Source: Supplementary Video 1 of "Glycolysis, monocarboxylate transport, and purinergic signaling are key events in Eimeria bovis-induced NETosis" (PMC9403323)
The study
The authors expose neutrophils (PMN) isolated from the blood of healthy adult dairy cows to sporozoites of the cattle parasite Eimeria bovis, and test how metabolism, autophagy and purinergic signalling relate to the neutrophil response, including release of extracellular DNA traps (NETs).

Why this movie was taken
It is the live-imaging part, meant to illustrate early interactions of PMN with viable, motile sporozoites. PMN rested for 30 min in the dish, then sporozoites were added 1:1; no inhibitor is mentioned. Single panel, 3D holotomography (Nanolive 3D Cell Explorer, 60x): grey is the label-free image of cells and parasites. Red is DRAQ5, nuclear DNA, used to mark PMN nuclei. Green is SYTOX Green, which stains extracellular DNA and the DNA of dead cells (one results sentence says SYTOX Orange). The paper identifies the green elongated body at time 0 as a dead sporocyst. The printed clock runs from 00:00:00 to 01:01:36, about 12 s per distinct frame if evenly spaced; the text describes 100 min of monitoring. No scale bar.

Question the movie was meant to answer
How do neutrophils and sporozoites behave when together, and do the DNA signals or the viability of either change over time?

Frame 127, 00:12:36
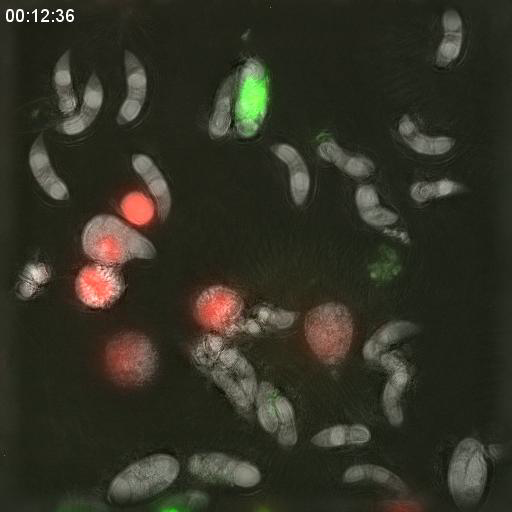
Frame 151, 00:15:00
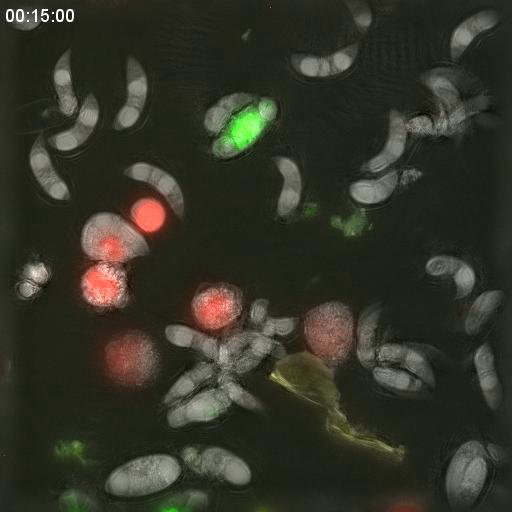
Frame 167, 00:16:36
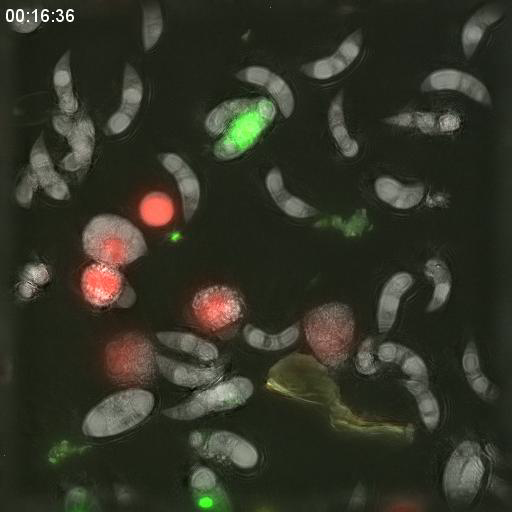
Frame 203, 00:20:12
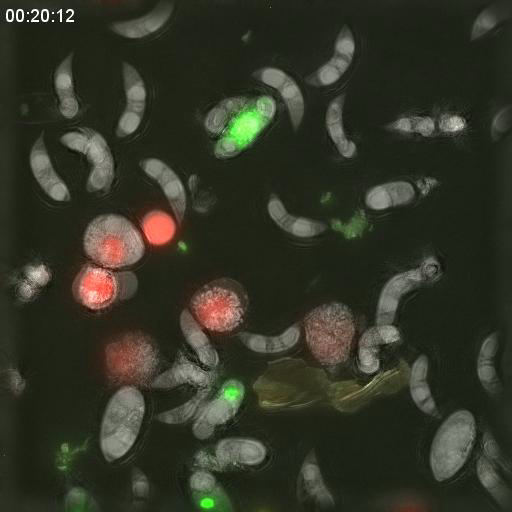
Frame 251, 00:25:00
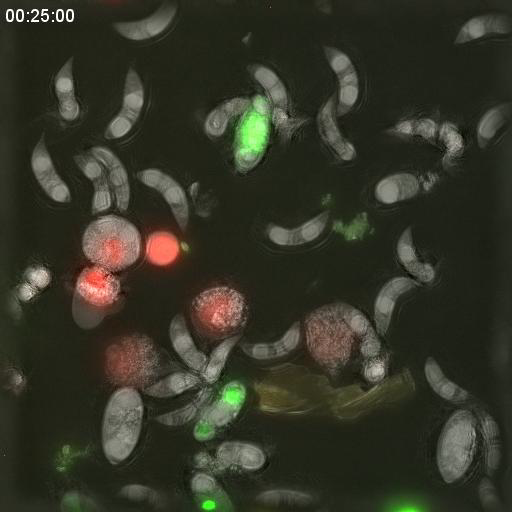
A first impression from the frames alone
A circulating granule-free bleb vanishes just before membrane failure. Seen: a large smooth lobe excludes granules and moves around the lower cell for about 20 minutes without crawling or consistently facing parasites. It is full at 00:31:48, gone at 00:32:00, and SYTOX rises by 00:32:12. The central cell blebs similarly, quiets by about 00:25:00, and fails only near 00:54. Known: blebs are inflated by cortical contractile pressure. Inference: collapse may report pressure loss at the breach or cortical failure just before it, making bleb arrest a possible early sign of lysis. The central cell shows that stopping alone does not predict prompt death.

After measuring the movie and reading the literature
A neutrophil's roaming bleb vanishes as it lyses
In one of five cow neutrophils that died on film, a bulge that had moved around the cell for about 20 minutes disappeared in the same 12-second step in which a dead-cell dye began to enter, so this movie does not show that its loss comes before membrane failure.

Neutrophils can push out blebs, smooth bulges of cytoplasm that granules do not enter. The lower cell of the left pair does so for about 20 minutes and then lyses. The question was whether loss of its bleb precedes membrane failure and could warn of it.

What speaks against that comes first. Of five neutrophils that lysed on film, one shows bleb loss together with dye entry. A second, the central cell, blebbed, quietened by about 22-25 minutes and failed steeply only near 55, with no collapse then. In the lower cell the lobe is present at frame 319 and gone at 321. SYTOX, corrected for grey and red, is at baseline through 319 and raised at 321 in four regions, with no comparable step in two neighbours. The two events share one 12-second interval and cannot be ordered here.

The bleb itself is real. It is visible from about frame 123 and plain from about 161. Its area proxy rises from 210 to 719 pixels, then drops to 43. 'Circulating' is too strong: it lingers, drifts and jumps, with 24 turns one way and 22 the other. It had shrunk just as abruptly before without dye entering; the difference at death is that it never returns. Its contrast fell early but was flat from frame 241, and lobe size may bias the measure, so dilution is unproven.

The best reading, for this one cell, is oncotic blebbing ending in membrane rupture, at about 0.6. Growth, lasting loss and simultaneous dye entry are seen. Swelling, pressure loss and rupture at the lobe are inferred. Cortical failure seconds earlier remains possible, since the lobe was already smaller and two-sided at 319. Ordering needs much faster imaging with actin and membrane markers. The trigger is untested: both blebbing cells had touched sporozoites, but there is no parasite-free movie and light damage is not excluded.

The paper mentions only pseudopods and increased activity, and Figure 5, the one figure of this experiment, ends at about 20 minutes. The supplement is unrelated. Blebbing, bleb rupture and lysis is an established sequence. The nearest opened study filmed large blebs before SYTOX entry in cells injured by a bacterial enzyme. What is left as new is one precisely timed example in a bovine neutrophil, an ordinary case of a known process.

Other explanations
1. Cortical failure or bleb arrest just before the breach (reader's second option): about 0.2. For: the lobe was already reshaped at 319 with no dye. Against: equally abrupt changes occurred earlier without dye; dye is up at the first lobe-free frame; the central cell stopped about 30 min early. Needs sub-second imaging; not runnable.

2. Lobe emptied but membrane still present: a variant of the best explanation. For: ring brightness stays about 4-6 levels above background and faint arcs appear. Against: no convincing outline in stretched medians. Undecided.

3. Ordinary retraction coinciding by chance: about 0.05. For: brief lobe-poor frames occurred before. Against: none returned after 321.

4. Ordinary motile protrusion (the paper's 'pseudopod'), with lysis from another cause stopping it: about 0.1. For: the lobes turn both ways and resemble leukocyte blebs. Against: growth, no translocation.

5. Optical or video artefact: about 0.05 or less. Neighbours do not change at 319-321 and no frames repeat.

Triggers, compatible with the above and untested: sporozoite contact (both blebbing cells were touched in frames 81-111, checks, but others were too) and light or dye toxicity (five neutrophils lysed within 32-55 min).

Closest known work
Nearest: PMC4111512 (opened, checks, passages): time-lapse of human cells injured by the bacterial phospholipase ExoU; large blebs (1.87-16.94 um) precede SYTOX Green influx and are said to accelerate rupture. Same: large blebs before dye entry. Differs: cell type, cause, and the passages read time bleb appearance, not disappearance. Left as new: only the frame-level coincidence of bleb loss and dye onset in one parasite-exposed bovine neutrophil.

PMC3513597 (opened, a check, passages): review of oncosis; blebbing, then bleb rupture and lysis. It also says permeability can rise before blebs rupture, which does not favour using collapse as an early sign.

PMC4552846 (opened, a check, passages): human leukocytes bleb after nocodazole, and anucleate fragments bleb after cutting. Differs: not a death study.

PMC7502743 (opened): actin disassembly precedes microvesicle shedding in NETosis. Differs: no large roaming lobe described.

PMC5752838 (opened, a check, passages): review of membrane changes in apoptosis, necroptosis and pyroptosis.

Not opened (search openings only): PMC7817837 (calcium in blebs), PMC10317692 (Besnoitia and bovine NETosis). PMC7132277 could not be opened.

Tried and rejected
A first threshold segmentation missed lobes plainly visible by eye (zero area at 305-311) and was discarded; angle-resolved width replaced it and does detect them. First core coordinates were wrong and were corrected. One-way circulation: turns are balanced. Regular period: no clear secondary peak, at most about 0.11. Membrane ghost: not convincing. An oval beside the bottom-left cell at 381-421 looked like a shed bleb but is a smooth, tumbling shell with debris inside, probably an empty parasite shell. Central-cell kymograph after about 220 is dominated by a static halo and touching parasites and gave no usable areas. Claims weakened on re-check: lobe dilution (plateau, size confound, no control), sharp granule freezing, and upper-cell contrast loss as a positive control. Not run: a contrast control on a stable object, which would be needed before claiming dilution.

